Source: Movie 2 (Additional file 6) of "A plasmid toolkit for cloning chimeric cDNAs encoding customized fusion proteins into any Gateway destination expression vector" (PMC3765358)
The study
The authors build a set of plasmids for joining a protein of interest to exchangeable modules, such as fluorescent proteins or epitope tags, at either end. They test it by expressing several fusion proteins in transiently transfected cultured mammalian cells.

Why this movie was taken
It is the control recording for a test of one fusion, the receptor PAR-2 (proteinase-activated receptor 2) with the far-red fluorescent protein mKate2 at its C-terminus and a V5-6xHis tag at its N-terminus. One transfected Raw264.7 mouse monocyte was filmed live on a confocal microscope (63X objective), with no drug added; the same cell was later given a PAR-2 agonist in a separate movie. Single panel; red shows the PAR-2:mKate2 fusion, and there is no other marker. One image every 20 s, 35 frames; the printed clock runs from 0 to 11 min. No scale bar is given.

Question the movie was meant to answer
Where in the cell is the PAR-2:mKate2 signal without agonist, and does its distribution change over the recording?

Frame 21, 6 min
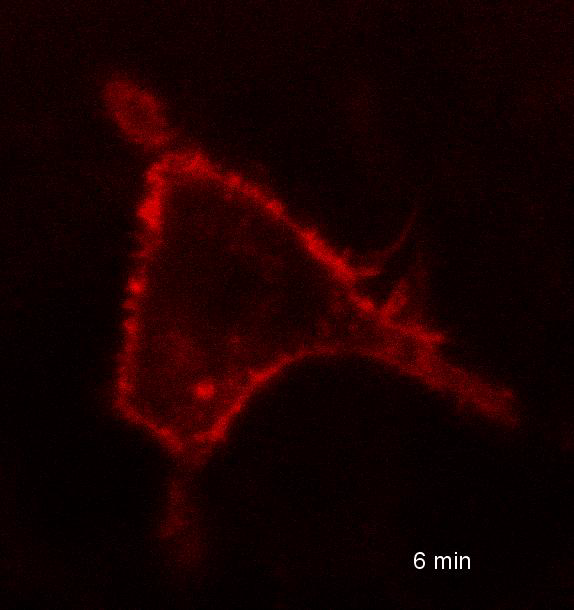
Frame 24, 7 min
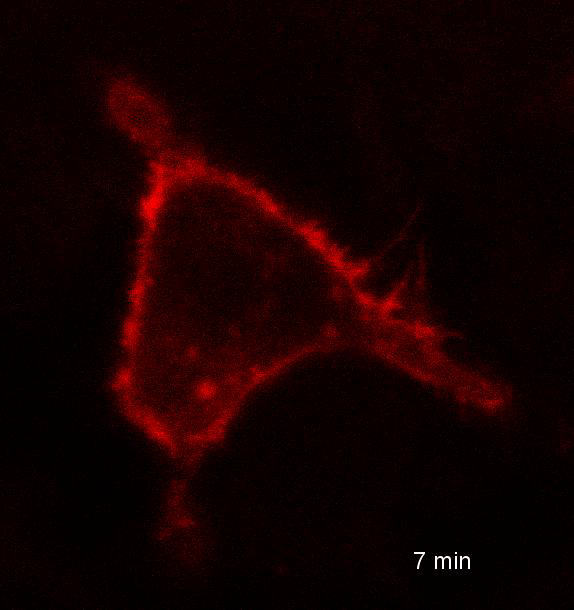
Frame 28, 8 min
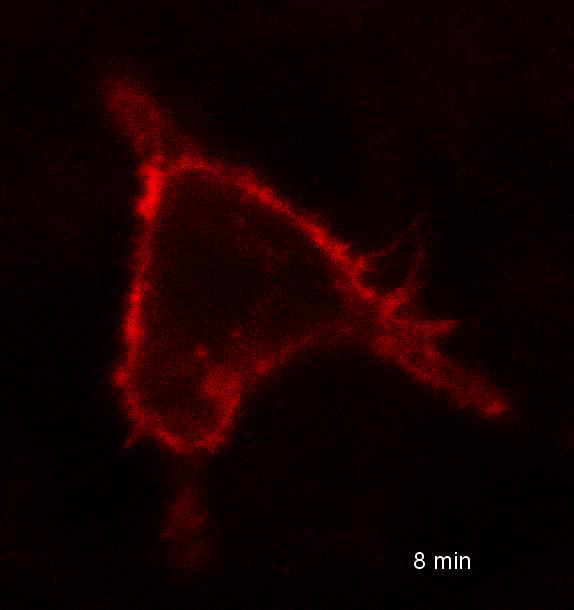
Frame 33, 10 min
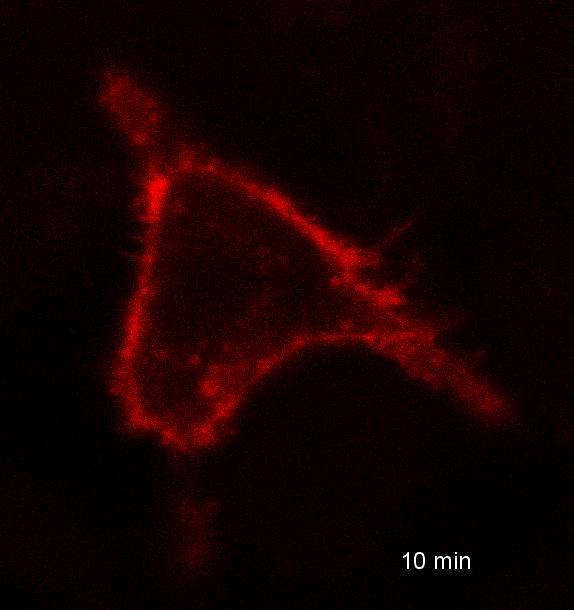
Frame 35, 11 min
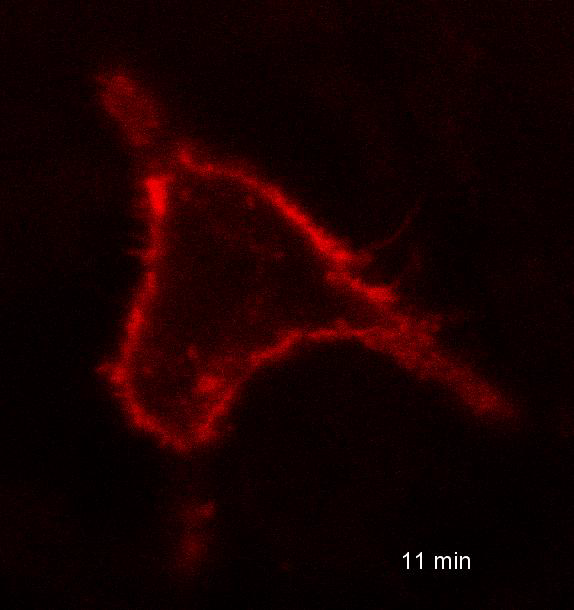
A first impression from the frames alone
PAR-2 condenses into a bright wedge beside the far lobe before any agonist is given. Seen: this stretch of border is among the brightest from the start. It broadens around frames 21-24, then in frames 31-35 becomes a compact, roughly triangular patch that outshines the rest of the border, while the background stays low. The summary treats receptor piling up near the far lobe in the later agonist movie as part of the response, so a similar build-up may already be under way without drug. Inference: folded membrane at a retracting corner, a uropod-like receptor cap, or a submembrane endosome cluster could each produce it. A vertical membrane wall turning into the section is the main alternative.

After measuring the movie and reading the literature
Bright receptor corner tightens without gaining total signal
In the one untreated cell filmed, a corner bright with PAR-2 label tightens into a brighter wedge, but its share of the cell-border signal does not grow while the wedge forms, so extra receptor gathering there is not shown.

The test that would decide this, a neutral membrane marker or a z-stack, cannot be run: one label, one plane, one untreated cell. What follows describes that single cell.

The wedge is real. In frames 21-24 the bright stretch of border beside the upper-left lobe is about 70 pixels long; in frames 31-35 it is 44, at constant width. Its brightest pixels gain about 17% over frames 21-27 while the brightest pixels elsewhere stay level. That happens within one focus block, so it is not simply an imaging jump, and I withdraw my earlier label of artefact.

The wedge does not, however, show receptor being added. Over the same period the corner's share of the border rises by no more than 2% in 3 of 10 measurement settings and falls in the other 7. The contour trace also peaks early, at frame 23, and declines. The left flank brightens as much as the corner in most settings. A similarly short patch existed in frames 18-20, and the corner was bright from frame 1.

Part of the brightening belongs to an imaging step. At 20-21 the borders gain 7-28% while both lobes and the nucleus do not, and background falls. This fits a refocus better than a gain change. The wedge takes its final form across another such step, at 30-31.

Several results lean the other way. Compared with frames 1-10, the final share is higher in 8 of 10 settings, and the corner gains on the top edge in all 10. A fixed corner box also rises. Late peaks are clipped, hiding any extra gain in the core. A modest early polarisation of receptor is thus not excluded, though it precedes the wedge and overlaps drifting haze and focus.

The best reading is labelled membrane regathered at a reshaping corner, by folding, retraction or a steeper wall; which of these is untested. The nearest paper opened shows that uneven membrane can imitate protein clustering and that a membrane marker separates the two. Only a single PAR-2 example is new here.

In the agonist movie, the same cell starts with the patch, as does Figure 4C at time zero. Corner share dips to 0.175, reaches 0.242 by about eight minutes, and label then spreads inward in clumps. The control does none of this. The paper's control-agonist contrast stands for this cell, with the caution that the corner was bright before treatment, which the passages read do not mention.

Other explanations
1. Wall turning upright or focal plane shift alone, no regathering: for, blurred lobe at another height and focus steps; against, peak rises and patch shortens within frames 21-30 without a step. About 20%.
2. PAR-2-specific enrichment (cap or uropod-like): for, peak 1.1-1.2 times the rest, start-to-end share up in 8 of 10 settings; against, share flat or falling during wedge formation and flank gaining as much in most settings; no marker. About 10%.
3. Submembrane endosome cluster: puncta lie inside the corner in frames 32-35, none seen entering it; not tracked. About 7%.
4. Agonist-type response already running: in matching boxes share goes 0.192 (frame 1), 0.175 (frame 5), 0.242 (frame 26, about 8 min) after agonist, then clumps spread inward; control ends at 0.198 without this spread. About 3%.
Noise or compression: rejected, patch persists in every late frame. Uniform gain change: disfavoured by lobes and nucleus, though noise slope changed 0.362 to 0.506.

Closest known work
Nearest, opened: PMC11217499: uneven membrane (ruffles, collapsed filopodia) makes uniformly spread proteins look clustered; a membrane marker separates this. Same ambiguity; differs in nanoscale imaging, proteins and a marker being present. Left as new: only one PAR-2-labelled macrophage example, cause untested.
PMC2671458, opened: flotillin caps and PSGL-1 in the uropod of stimulated neutrophils; a real protein cap, but chemoattractant-driven and other proteins.
PMC3226677, opened: PAR2-GFP and PAR2-mCherry in CHO cells lie at the plasma membrane and inside; passages read mention no corner cap.
PMC3842752: opening only, general PAR review.

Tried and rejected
Fixed-centre radial trace: dropped, corner moves and radius jumps to the vesicle. Fixed corner box: rose 291 to 330 thousand; membrane moving into the box is my inference, and the rise is reported as adverse. Image correlation: 20-21 step in all regions. Own earlier verdict of plain artefact: withdrawn, because peak concentration rises within frames 21-27. Earlier claim of 37-47% border jumps: narrowed, depends on threshold.

